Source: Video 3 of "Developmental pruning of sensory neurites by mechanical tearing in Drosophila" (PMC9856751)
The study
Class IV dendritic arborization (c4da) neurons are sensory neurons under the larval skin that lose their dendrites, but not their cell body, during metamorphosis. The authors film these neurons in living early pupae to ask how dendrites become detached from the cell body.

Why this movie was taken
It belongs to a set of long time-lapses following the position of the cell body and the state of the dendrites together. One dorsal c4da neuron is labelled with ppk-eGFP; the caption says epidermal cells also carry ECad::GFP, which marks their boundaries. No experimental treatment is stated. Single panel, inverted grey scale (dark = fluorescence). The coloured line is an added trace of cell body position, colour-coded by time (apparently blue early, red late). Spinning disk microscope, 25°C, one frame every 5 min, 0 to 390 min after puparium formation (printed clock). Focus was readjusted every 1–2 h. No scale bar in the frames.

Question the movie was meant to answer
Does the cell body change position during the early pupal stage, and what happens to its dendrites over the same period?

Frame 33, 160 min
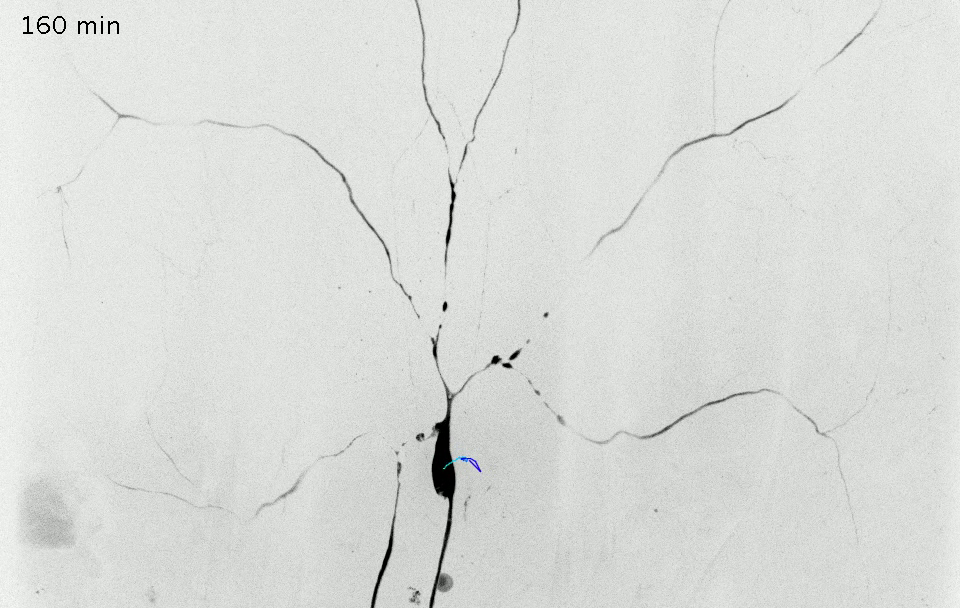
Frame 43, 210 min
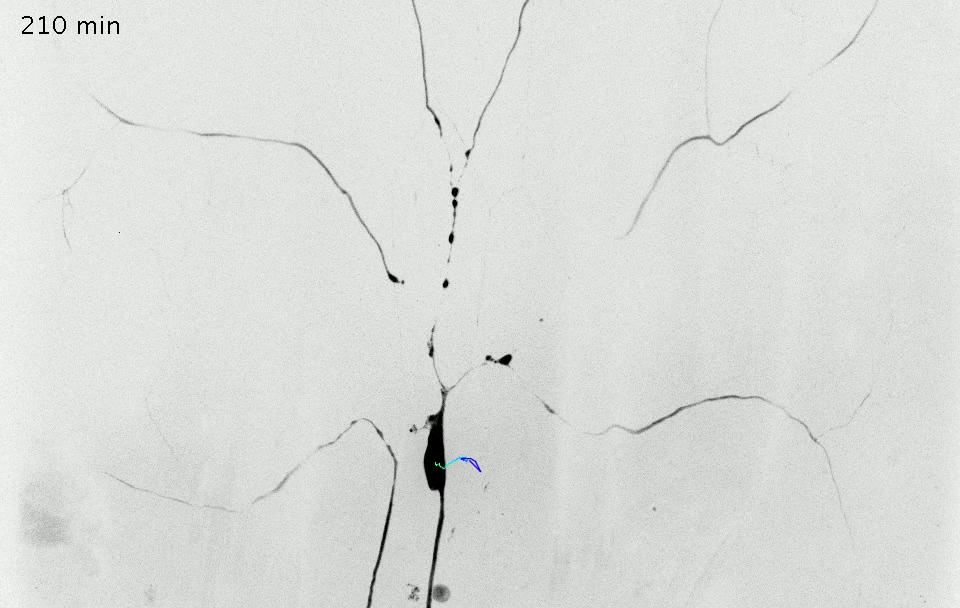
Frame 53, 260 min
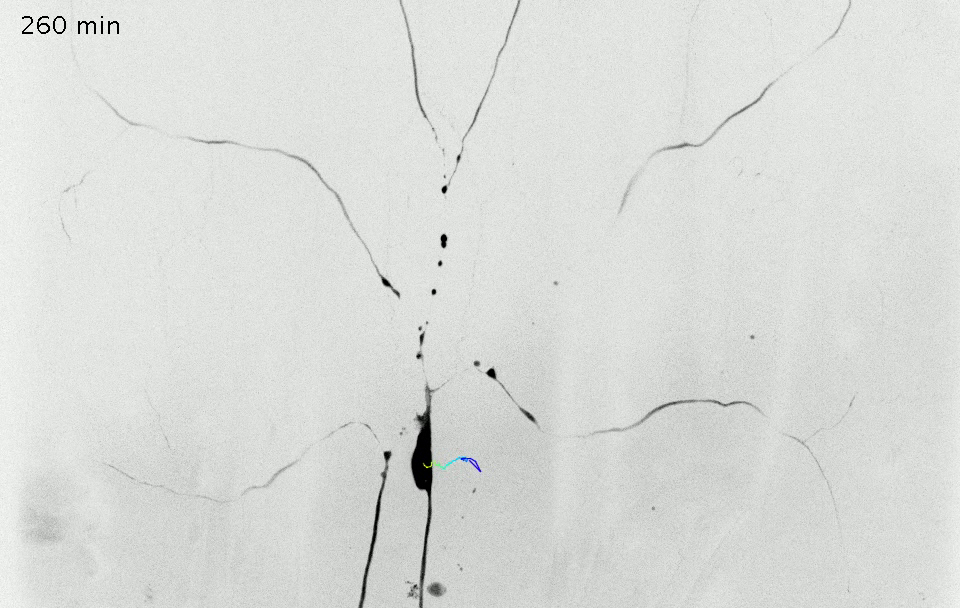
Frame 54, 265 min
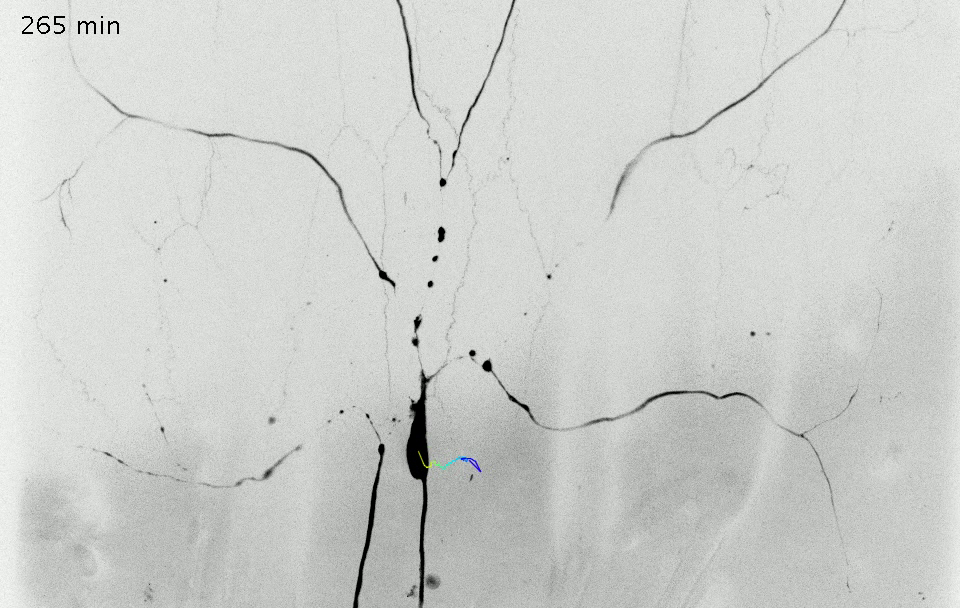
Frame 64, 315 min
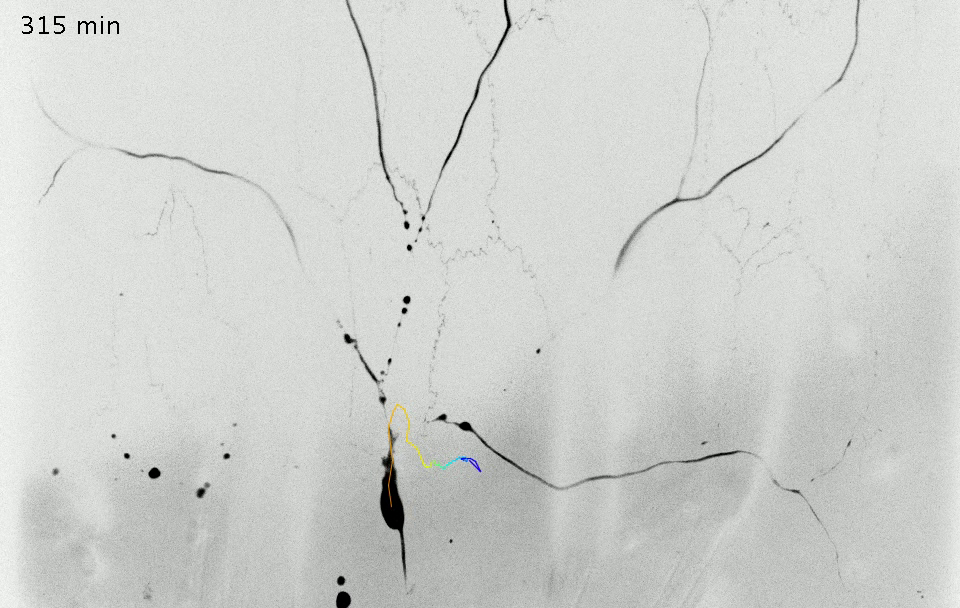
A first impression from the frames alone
A piece of dendrite that looked detached refills, rejoins the soma side, and then parts from its own outer branch. At 160-210 min the bulb is the retracted inner end of the outer dendrite, with an emptying gap between it and the trunk. By 285-300 min a thick GFP-filled segment joins the bulb to the trunk's bead chain. By 315-330 min the bulb belongs to the soma-side stump and a new gap lies on its far side. The visible break has therefore moved from one side of the bulb to the other. This implies that the first gap was still bridged by an empty membrane tube, or that the parts re-fused. Refilling takes place while the soma moves toward the dendrites, and re-breaking during the reverse swing, so strain may open and close a collapsed tube. That link is inference. It matters because a gap in a cytoplasmic label is commonly scored as severing.

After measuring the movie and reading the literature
An apparently broken dendrite refills, then breaks farther out
In one fly sensory neuron shedding its dendrites, one dendrite faded to an apparent gap, filled again with fluorescence and later showed a gap farther out, so in this neuron a first dark gap was not a lasting cut.

The decisive test, a membrane label, cannot be run here, and the proposed strain link failed its step-to-step test. What follows concerns two dendrites of one neuron.

In the upper-left primary dendrite the stretch between trunk and first bulb empties from about 150 min. In 9 of 22 frames between 165 and 270 min its signal does not exceed that of equal-length empty corridors. In other frames dots or a thread appear on the same line, notably at 170-185 and 230-250 min, then fade again. From 270 to 285 min the stretch fills, and by 300 min a thick segment joins bulb and trunk. The dendrite beyond the bulb meanwhile dims, and an empty stretch lies there by 315-330 min. Blur makes the onset of that second gap uncertain; at 355-390 min the outer stump is sharp and, by eye, separate from the beads on the soma side.

The right-hand dendrite also goes from dim and intermittent to continuous from 220 min, but its signal never reached background. It is a milder case, and no shifted break was established there.

Brightness steps at 160 and 265 min do not coincide with either refill. Slow focus drift remains possible, since there are no z-stacks.

I favour a collapsed, beaded tube that was never cut, at about 65%. The threads and the second dendrite support it. The nine frames without a bridge, the thread's loss at 255-265 min and the spike growing from the bulb also fit cutting and re-fusion. Whether cytoplasm flowed, and from which side, is inferred.

Distance and brightness are anticorrelated over hours, but both drift; step-to-step correlations are +0.10 on the left and -0.44 (p 0.053) on the right. Right-hand refilling precedes the large cell-body swing. Strain is therefore untested as a cause.

I saw no repeat in five other movies, but only V4 is long and clear, it moves mainly one way, and I did not apply the path measure to it.

Fig 2A'' shows this gap without a severing arrowhead, and Fig 2F shows a faint beaded dendrite before severing. The authors thus seem not to have called this gap a cut, which weakens the first reader's warning. The passages read describe thinning and blebs but not refilling or a shifted break. The opened review describes thinning followed by separation; a worm study that I did not open reports reconnection after laser injury. What is left as new is reversibility of the apparent gap in one dendrite, with partial support from a second. My literature search was small.

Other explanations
1) True cut, then regrowth and re-fusion (about 18%). For: nine frames without detectable signal; spike from the bulb at f45-49; thread lost again at f52-54. Against: dots and threads on the same line; a second dendrite refills where a faint signal never quite disappeared.
2) Focus or exposure (about 10%). For: refocusing, brightness steps at f33 and f54, no z-stacks, and blur of the outer dendrite at f59-66, which affects the far-side gap most. Slow drift out of focus between steps cannot be excluded for the first gap. Against: the f54 step left the gap empty, filling followed within one block, beads on both sides stayed sharp, and the right dendrite brightened while the whole-frame count of saturated pixels fell.
3) Overlap of separate pieces in projection (about 7%). For: the pieces come closer, about 67 to 52 px over f38-58. Against: joined for 10 frames during tissue movement.

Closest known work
Nearest opened: PMC9856751 (source; same movie; thinning and blebs before severing, this gap shown and left unmarked). New relative to it: the refilling and the later gap on the far side of the bulb.
PMC11267989 (2024 c4da pruning review, opened by keyword): thinning, varicosities, separation; no refilling in the passages returned.
Not opened, search-result openings only: PMC8989329 (laser-cut C. elegans dendrites reconnect after injury; not pruning), PMC7190353 and PMC5660205 (axon tension mechanics and calibre), PMC8785443 (compression-induced varicosities). Kanamori 2015, on thinning by local endocytosis, is cited in the review and was not opened.

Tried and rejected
Step change in focus or gain as the cause of refilling: rejected by timing; slow focus drift not excluded. Frame-to-frame strain link: absent on the left, borderline on the right. A mirror-image break on the soma side of the right dendrite: not established, since that path kept above-background medians with runs of at most 6 px to f63. Refilling in V4: none seen, but not measured. Not run because the call budget was used: path measure on V4, matched empty corridors for the far-side gap, and a drift-corrected test of distance against darkness.

